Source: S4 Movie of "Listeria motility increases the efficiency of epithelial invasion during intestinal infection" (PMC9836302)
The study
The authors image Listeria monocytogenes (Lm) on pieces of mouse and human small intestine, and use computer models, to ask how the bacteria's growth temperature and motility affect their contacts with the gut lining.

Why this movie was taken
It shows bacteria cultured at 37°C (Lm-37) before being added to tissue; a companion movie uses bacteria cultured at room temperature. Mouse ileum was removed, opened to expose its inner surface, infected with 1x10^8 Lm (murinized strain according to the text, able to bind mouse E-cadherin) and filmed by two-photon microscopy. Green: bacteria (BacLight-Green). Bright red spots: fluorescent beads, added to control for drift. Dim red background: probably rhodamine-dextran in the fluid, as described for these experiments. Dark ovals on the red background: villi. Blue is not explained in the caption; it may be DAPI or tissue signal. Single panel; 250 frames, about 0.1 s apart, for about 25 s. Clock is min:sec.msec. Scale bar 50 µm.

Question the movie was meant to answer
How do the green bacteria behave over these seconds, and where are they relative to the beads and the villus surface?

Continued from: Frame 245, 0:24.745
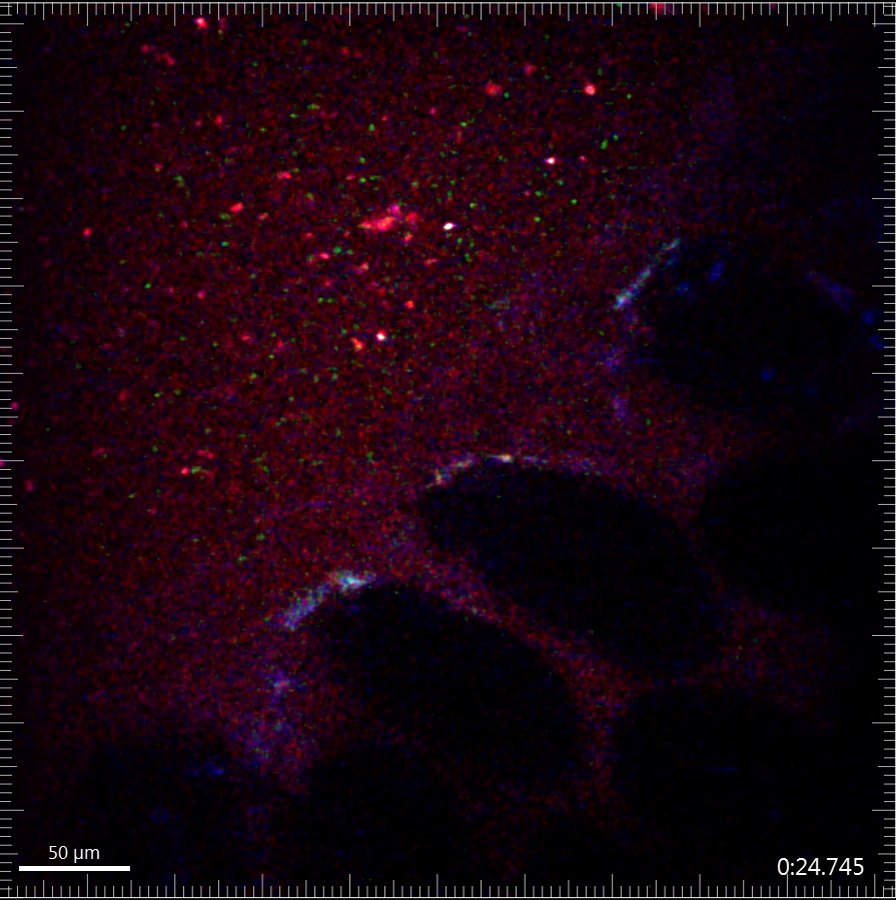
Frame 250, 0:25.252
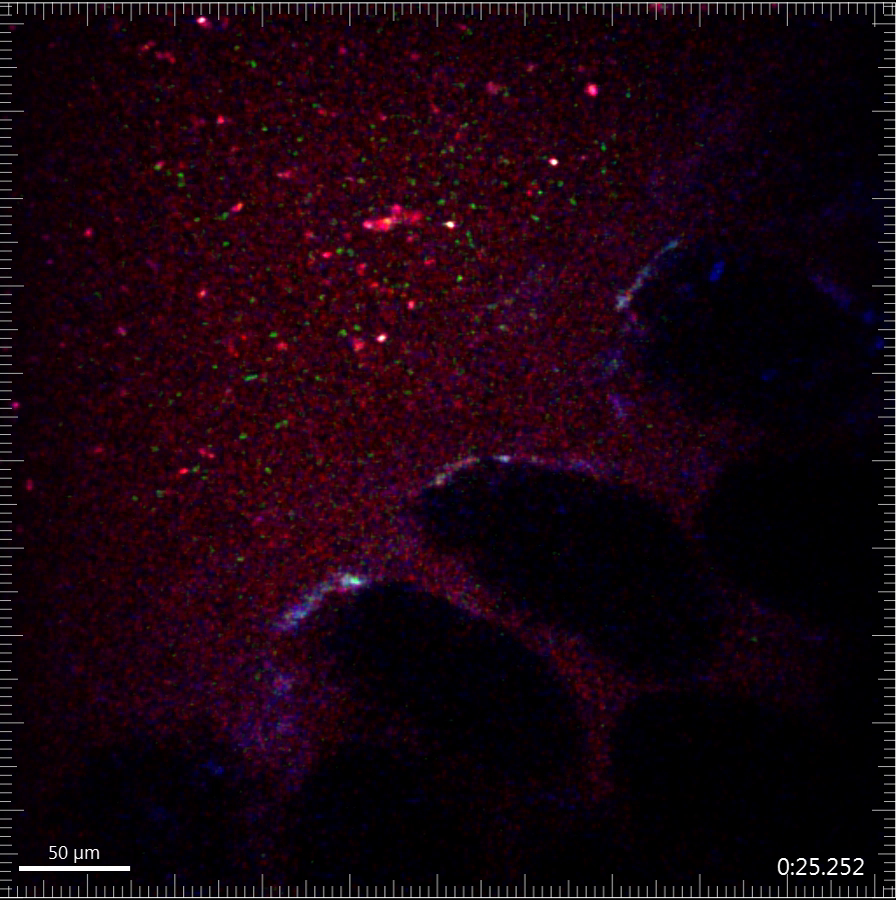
*Listeria* remain suspended through the last half second, with no visible advance toward the villi. Traceable beads shift mostly about half a micrometre, at most about 1 µm, while the epithelium stays still. A swimmer at 10–20 µm/s would cover roughly 5–10 µm, and no bacterium clearly does so; the speck near the uppermost villus shows again at about the same place, so it is not travelling now. One rod-shaped bacterium in the open lumen stands out over the final few tenths of a second and stays in place, as expected for a non-swimming cell lying flat in the optical section, though it is too brief a view to exclude motility in others.

The irregular cluster keeps its place and overall form, supporting a coherent aggregate or mucus-trapped debris over chance overlap of beads. Its bacterial-channel signal is about that of beads of similar brightness, so bleed-through explains it without trapped cells. The intervillous speck is still at its place deep in the gap, consistent with retention there. Villus-tip signals hold their places, so the movie ends without demonstrated new attachment.

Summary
A bacterium must cross lumen and mucus before InlA can bind exposed E-cadherin. Known repression of flagellar genes at 37°C (PMC3150276) predicts passive transport. At 0:00, *Listeria* were dispersed with beads in the lumen, largely tens of micrometres from dextran-excluding villi. Fluid crept past still tissue throughout: beads more than 200 µm from the villi drifted about 1 µm/s, mostly away from them, and those 60–100 µm away about 0.2 µm/s. Bacteria followed nearly the same gradient, with Brownian jitter of about 0.3 µm²/s. Beads faded in and out all along, so fluid probably also moved through the optical section. A bead-channel cluster entered focus from about 0:21. Near tissue, a few bacteria stayed almost fixed for 10–25 s, and two specks made brief moves of 10–16 µm at 8–9 µm/s toward the uppermost villus (0:00.1–0:01.9 and 0:23.1–0:24.4). Villus-tip patches kept their places, and no new attachment was demonstrated. If diffusion alone acted, crossing 50 µm would take roughly an hour, so 25 s samples only a small part of delivery.

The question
The movie answers this partly. Most Lm-37 behaved like passive particles: they remained intermingled with beads, mostly away from the villus surface, and drifted with them. Many could be followed for 2 s or more, at median speeds below 1 µm/s, whereas the same search found about five times as many fast runs per bacterium in the room-temperature companion. The two brief moves near the uppermost villus are exceptions; with no bead beside them, a local current and a rare swimmer cannot be told apart. One speck lay between villi for the whole movie, and another lingered about 14–17 µm above the middle villus from 0:09 to 0:23 without touching it. Crowded specks could still hide rare swimmers. Tip patches overlap the unexplained channel, and one brightened and dimmed in all channels, so they cannot be called attached bacteria.

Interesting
1. Beads are absent, and bacteria two to three times sparser, between about 20 and 50 µm from the villi, although dextran fills this zone. Mucus may slow micrometre-sized particles while admitting the tracer, but mouse ileal mucus lets bacteria-sized beads through in other explants (PMC3865249), so incomplete mixing or short settling time is a serious alternative. The pattern is fairly sure, its cause uncertain. Stain mucus, remove it enzymatically and compare bead sizes over time.

2. Bacteria near the tissue move less than those in the lumen. Three specks sat deep between villi at the start; two faded, and the brightest stayed from 0:00 to 0:25, shifting less than 3 µm and jittering far less than luminal bacteria. It lay about 15 µm from the walls, so mucus or still fluid is likelier than binding to epithelium. Confidence in retention is fairly high, in the cause low. Track in three dimensions for minutes, comparing wild-type and *inlA*-deficient bacteria.

3. Two specks moved the same way along almost the same path near the uppermost villus, 23 s apart. A pulsing local current would explain the shared path; rare motile cells would explain the speed. Confidence in the movements is high, in either cause low. Add dense small beads near the villi and repeat with a *flaA* mutant.

